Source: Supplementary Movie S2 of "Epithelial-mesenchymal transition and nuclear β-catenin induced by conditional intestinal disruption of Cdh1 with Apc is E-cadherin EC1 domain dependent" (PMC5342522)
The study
The authors grow organoids in Matrigel from intestinal adenomas of mice lacking Apc, and use adenovirus carrying Cre and GFP (Ad-Cre-GFP) to delete floxed Cdh1, the E-cadherin gene. They examine how E-cadherin affects adhesion, cell shape and beta-catenin location.

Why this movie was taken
It is probably the control for the Cre virus: Apc-deleted organoids with normal, non-floxed Cdh1 (Cdh1+/+), treated with Ad-Cre-GFP. Companion movies show floxed-Cdh1 organoids with the same virus, and an EDTA treatment. The match rests on file order and the supplement's label; there is no caption and the main text numbers the movies slightly differently. Single panel, greyscale transmitted light; no fluorescent marker is visible in the supplied frames. The methods give a Zeiss LSM510 META, 10x objective, 37°C, one image every 2 min, for 24 to 72 h; the file has 396 frames, so the interval and total time here are unsure. No clock or scale bar is visible in the supplied frames.

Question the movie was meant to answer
What happens over time to the shape, size and cells of organoids with normal Cdh1 after Cre virus treatment?

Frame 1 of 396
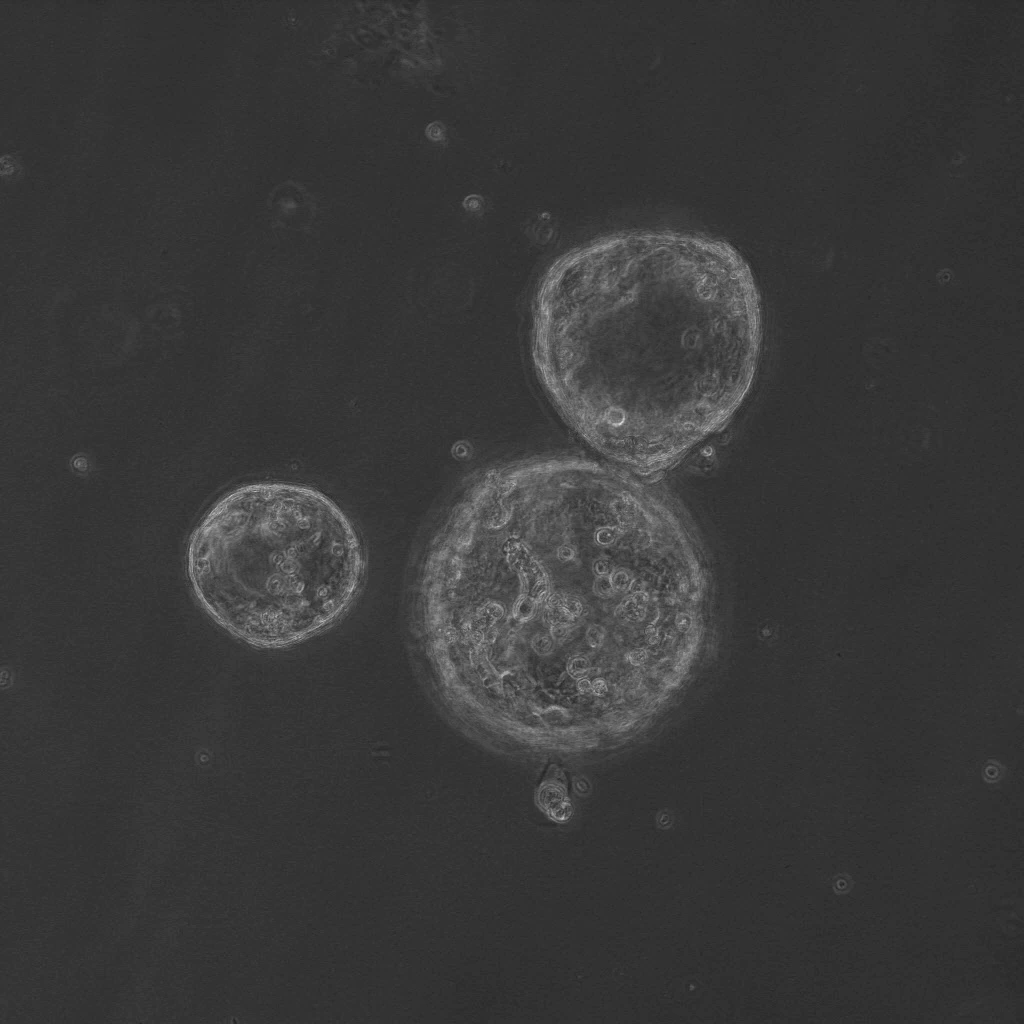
Three Apc-deficient adenoma organoids sit in Matrigel, each a hollow cyst walled by an epithelial sheet, probably one cell thick. In such organoids the basal side faces the gel and the apical side faces the lumen. Without Apc, beta-catenin escapes degradation and Wnt signalling stays on, so in other work these cells remain progenitor-like and grow as spheres instead of budding crypts. E-cadherin joins neighbouring cells through their catenin-linked actin, letting the sheet hold tension and, with tight junctions, seal a fluid-filled lumen whose pressure rounds the cyst. If this is the Cdh1+/+ control, Cre has no floxed Cdh1 to remove, so the movie tests whether virus, Cre or imaging alone disturbs that adhesion.

At the start the epithelia look intact: all three have continuous, smooth outer borders and no buds. The two more isolated contours are round, while the upper organoid tapers where it meets the largest one; whether they truly touch or overlap at different depths is unclear. Rounded bodies and a curved string of material lie within the largest outline, probably cells and debris shed into its lumen, though some could lie on the wall. A small cell cluster sits just outside it. Neither infection nor recombination can be read from transmitted light.

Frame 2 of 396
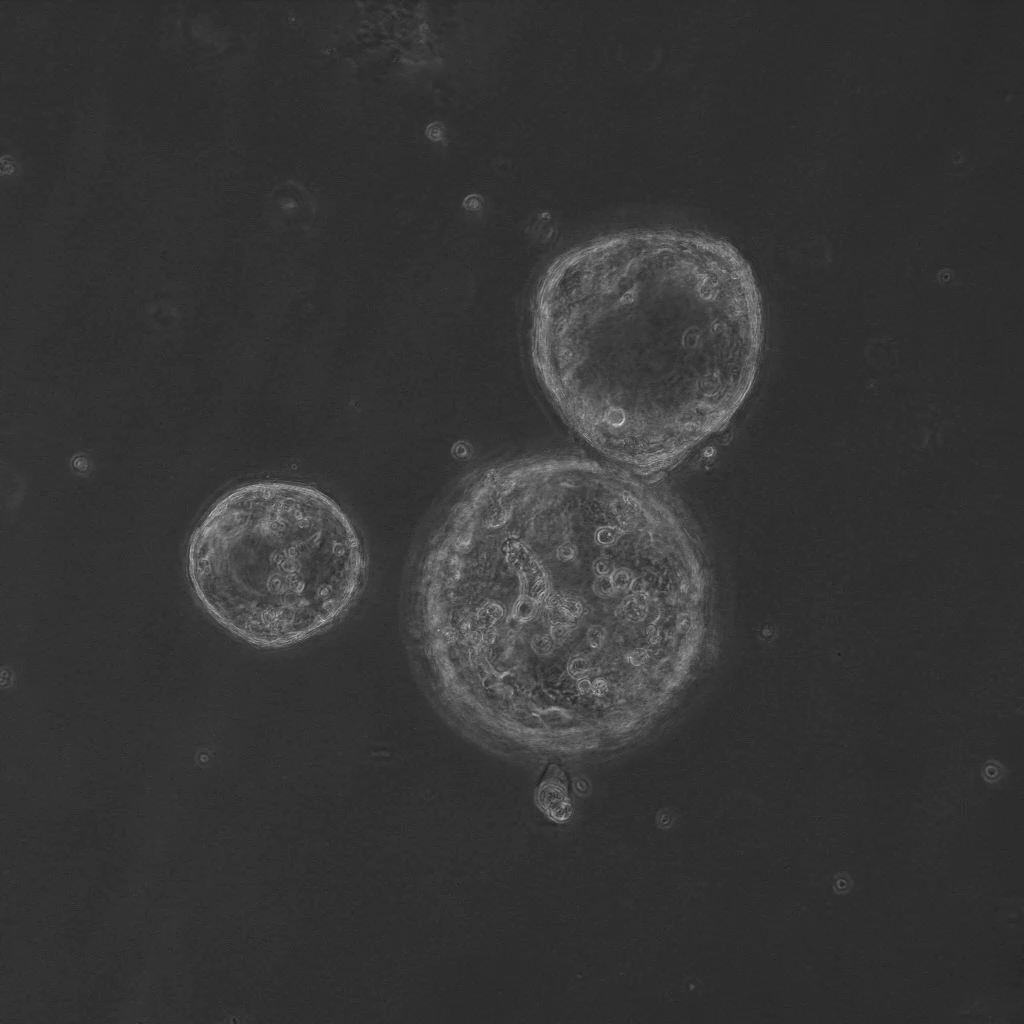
The three epithelia hold their size and shape over this single interval, so the balance between lumen pressure and wall tension has not visibly shifted. Their borders stay continuous, and the upper organoid keeps its tapered end against the largest one. No cell is seen rounding up or leaving a wall, which fits intact adhesion but is far too short a test of any effect of virus or Cre; even where Cdh1 is floxed, existing E-cadherin protein would have to turn over before junctions weakened.

Inside the largest organoid, the string-like material and round bodies keep nearly the same arrangement, with only slight differences in the string's outline. They are probably trapped in lumen mucus or resting on the wall, rather than drifting freely. A few small round profiles in the upper organoid look sharper, but slight movement or a focus change could explain that, so I would not call it new shedding.

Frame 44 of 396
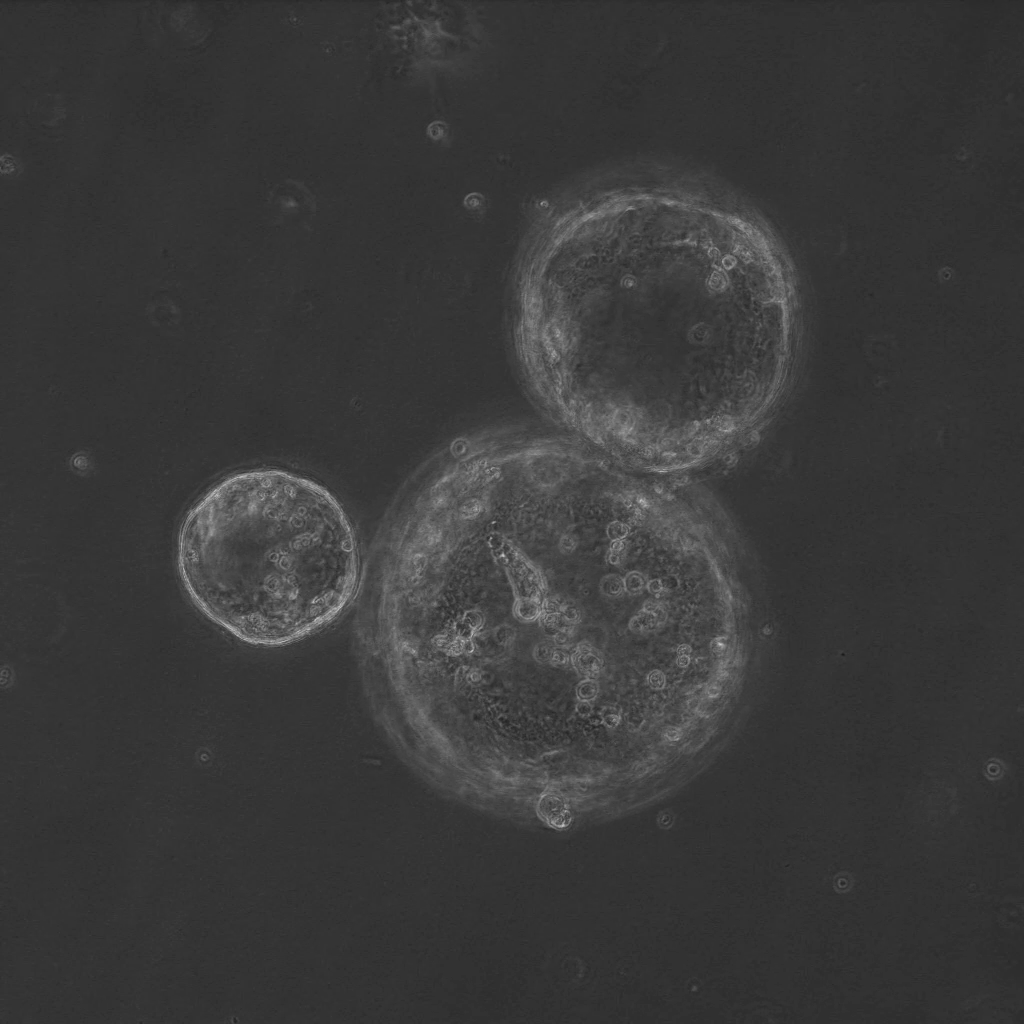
The two larger organoids are inflating while their epithelial sheets stay closed. The largest widens steadily by about a third and the upper one by about a fifth, whereas the small one barely grows. Assuming near-spherical cysts, the largest has roughly doubled in volume, so most of the gain is probably lumen fluid: the cells pump ions inward, often chloride through CFTR in other intestinal organoids, and water follows. Cell division may add wall area, but no division is resolvable here.

The upper organoid loses its taper and becomes almost spherical, as expected when rising pressure spreads tension evenly through a cohesive sheet. That requires working junctions, so adhesion appears intact so far. The largest wall has reached the outside cell cluster and nearly touches the small organoid, which has shifted slightly away, perhaps pushed through the gel. Its broader, blurred rim may mean the focal plane lies off the equator rather than that the wall thickened.

Inside, the curved string has straightened into a club, and the loose bodies spread only modestly.

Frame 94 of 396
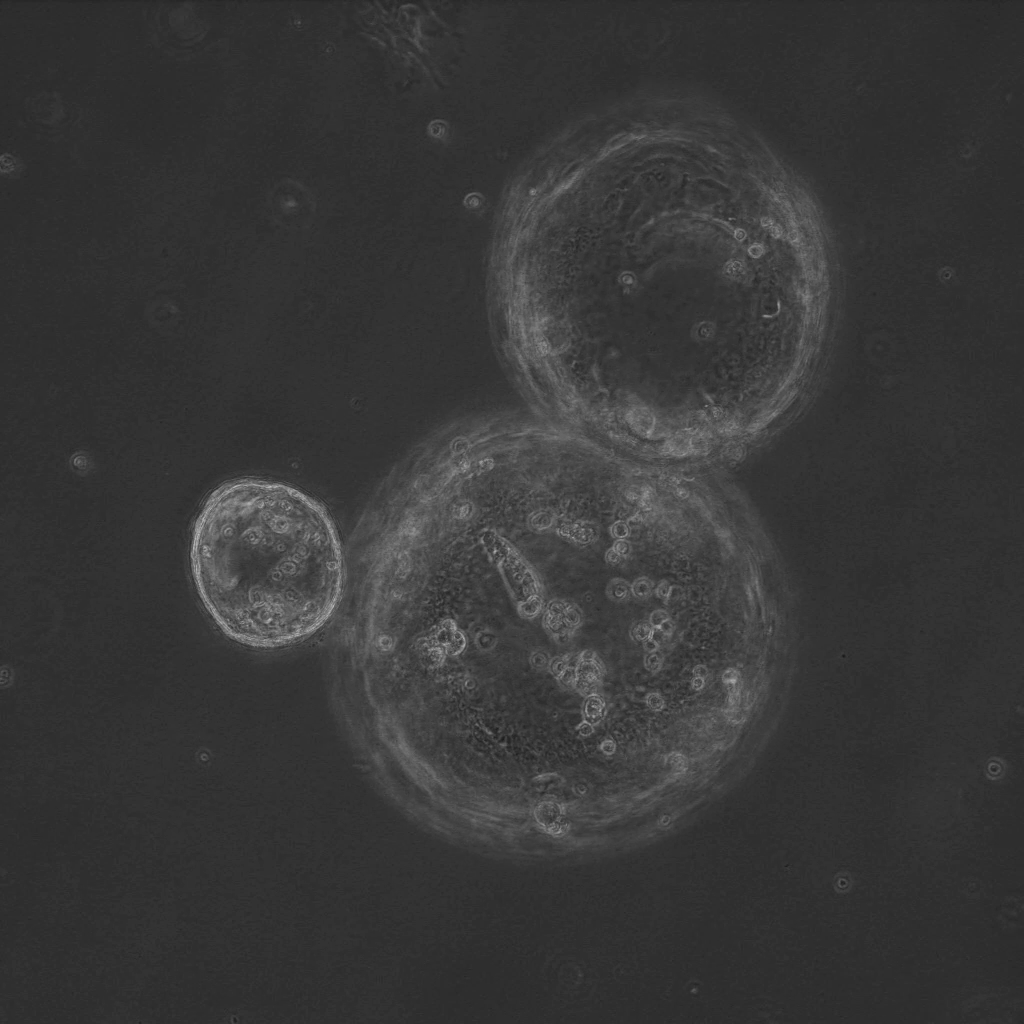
The two larger cysts keep filling, while the small one loses volume. Its outline holds steady at first, then contracts within a short part of the interval to a slightly irregular shape and stays small as an oval about one-sixth narrower. If its depth shrank similarly, it lost roughly a third of its volume. That speed suggests lumen fluid escaping through a brief breach, as other intestinal cysts do, though no tear or jet is visible. The wall remains a closed sheet and no cells scatter, so this does not look like general loss of E-cadherin adhesion. Its long axis now runs along the largest organoid's advancing wall, so squeezing probably contributes.

The largest and upper cysts widen by about 10–15%, which still requires sealed junctions. The outside cluster stays put as the largest outline passes it, so it probably lies above or below the equator. A new clump within that outline may be extruded cells, or cells coming into focus.

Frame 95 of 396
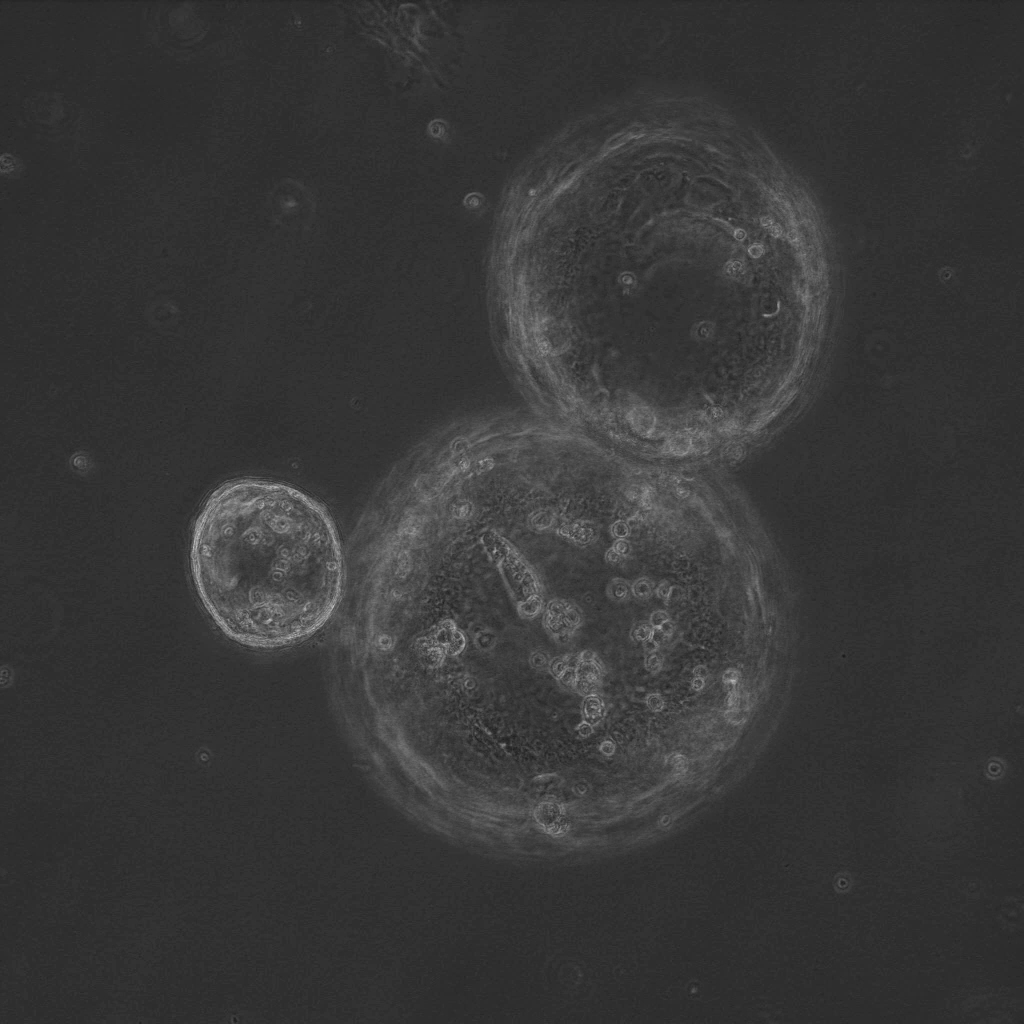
All three epithelia hold their size and shape over this single interval, so fluid entry and wall stretch are too slow to see from one frame to the next. The small cyst keeps the same smooth oval outline, with no further shrinkage and no refilling. This fits a breach that has already closed, although a wall left slack by an open leak could look the same this briefly.

A short row of round bodies inside the small cyst shifts slightly while its wall stays put, so these are probably shed cells or debris loose in the lumen rather than part of the epithelium. In the largest cyst, the club and cell clumps keep their arrangement, which suggests that they are held in mucus or resting on the wall. No cell visibly leaves any sheet, so there is still no sign of failing adhesion.

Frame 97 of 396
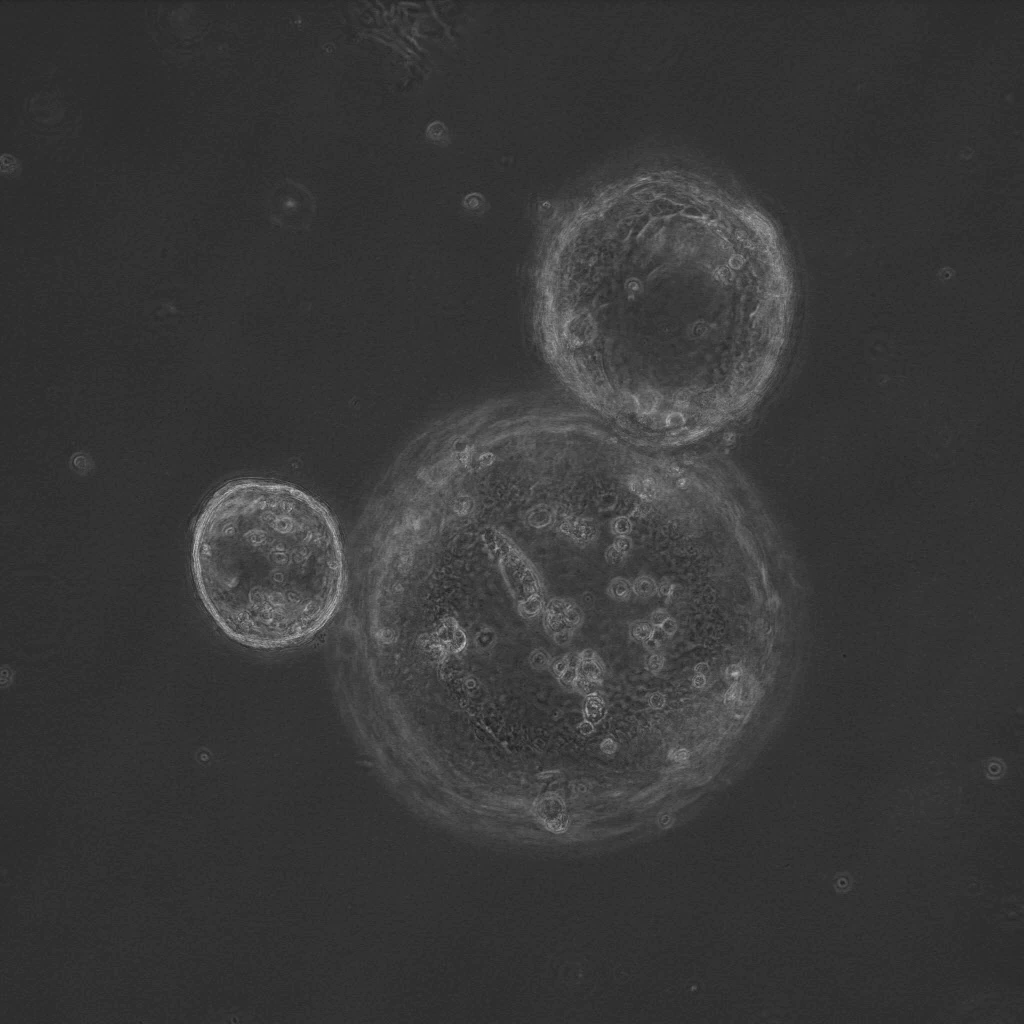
The upper cyst suddenly deflates, most plausibly because its epithelium opened a small breach and pressurised lumen fluid escaped. It narrows by about a quarter, losing roughly half its volume if its depth shrank similarly. Most of the loss comes in the first of two frame steps and then slows, as expected when pressure and stored wall tension drive the outflow and then run down. Active transport or cell loss would hardly work this fast. No tear or jet is visible.

The sheet recoils as one continuous wall, its far side drawing in toward the contact with the largest cyst. Wrinkle-like lines sharpen inside that far side, and the rim looks denser, probably because the released cells become taller and narrower. No cells scatter, so junctions still hold across most of the sheet, arguing for local rupture rather than general adhesion failure.

The largest cyst keeps its size but shifts slightly toward the space vacated, perhaps as the gel relaxes. The small cyst is unchanged.

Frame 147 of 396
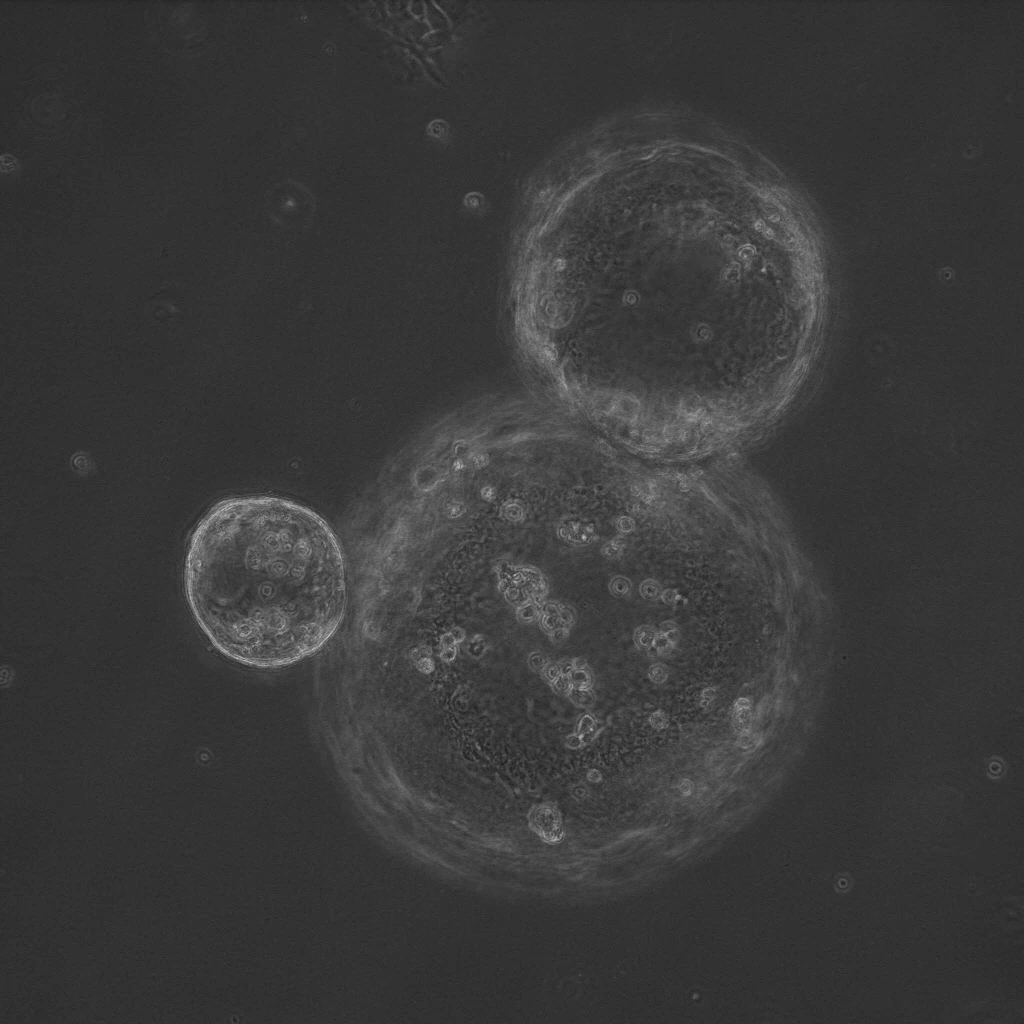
The upper cyst has resealed and is refilling, which strongly supports a local, reversible breach. It widens steadily by about a quarter, recovering most of the volume that it lost in two frame steps. Rapid loss followed by slow recovery fits pressure-driven escape, then ion pumping with water following; an open leak would let the new fluid out again. The wrinkle-like lines fade early as returning pressure pulls the slack sheet taut. Surviving cells probably closed the gap by drawing neighbours together, though the repair site is not visible.

The small cyst becomes nearly circular as its short axis widens slightly, so it too probably resealed, making a persistent leak less likely. The largest keeps growing, by about a tenth in width, without deflating. Inside it, the club keeps its length at first, then shortens into a rounded clump, probably as mucus or dead-cell material loosens. All three sheets remain cohesive, as expected with E-cadherin retained.

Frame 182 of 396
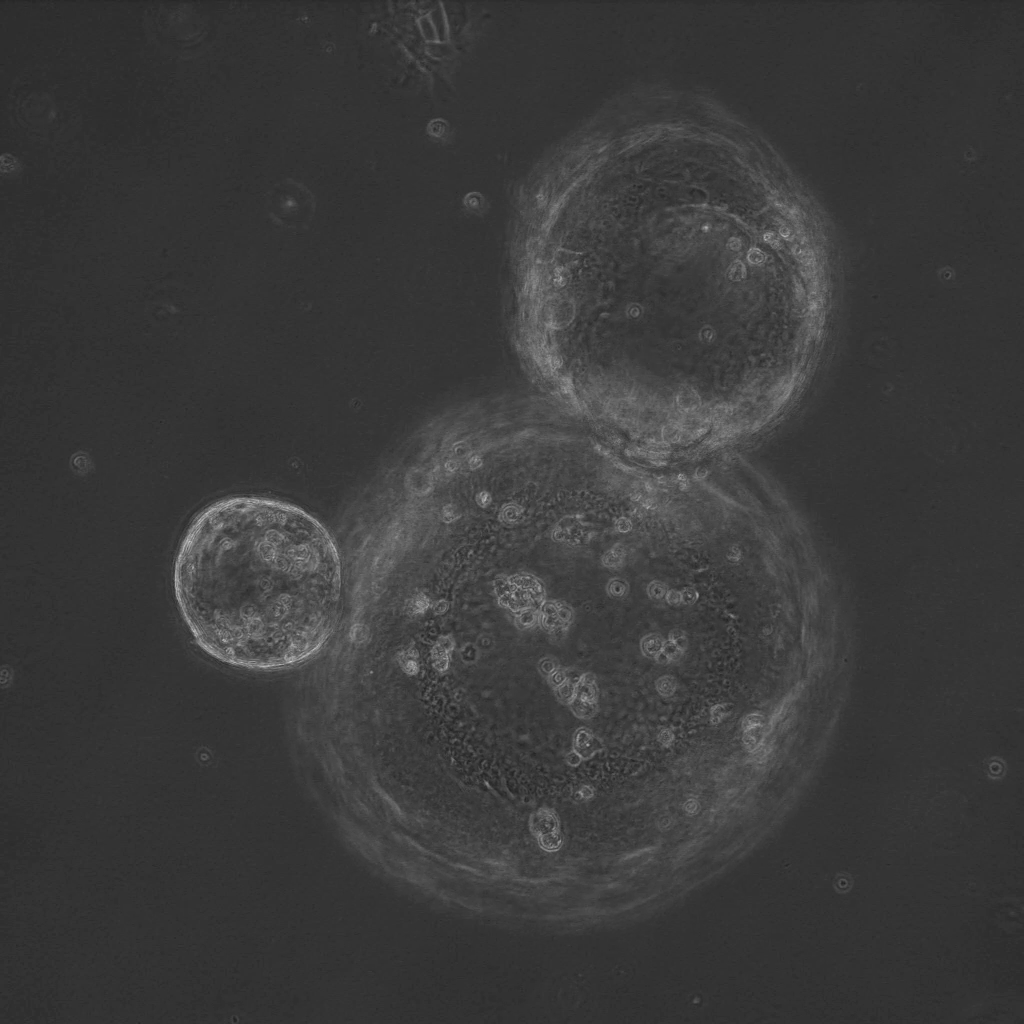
The upper cyst springs a small leak partway through this interval, while the largest and small cysts keep filling. The upper epithelium is still inflating when, over about five frames (162–167), it narrows by about 5%, losing perhaps an eighth of its volume. It then widens again slowly, regaining roughly half of that width. The loss is much smaller and slower than its earlier collapse, so it is probably a partial leak that closed before the tension was spent; a brief contraction of the wall could look similar.

As it narrows, the upper wall thickens and tapers toward the contact with the largest cyst, and it ends somewhat longer than wide. Pressure alone would round it, so the contact, or uneven stiffness in the gel or healed wall, probably directs the stretch.

The largest widens smoothly by about 6–7% without a step, so the leaked fluid does not obviously enter it. The small cyst gains a few percent, becomes almost circular, and shifts slightly away from the advancing wall, strengthening the case that its earlier breach closed. Cell clumps in the largest lumen mostly keep their arrangement, and no sheet splits, consistent with retained E-cadherin adhesion.

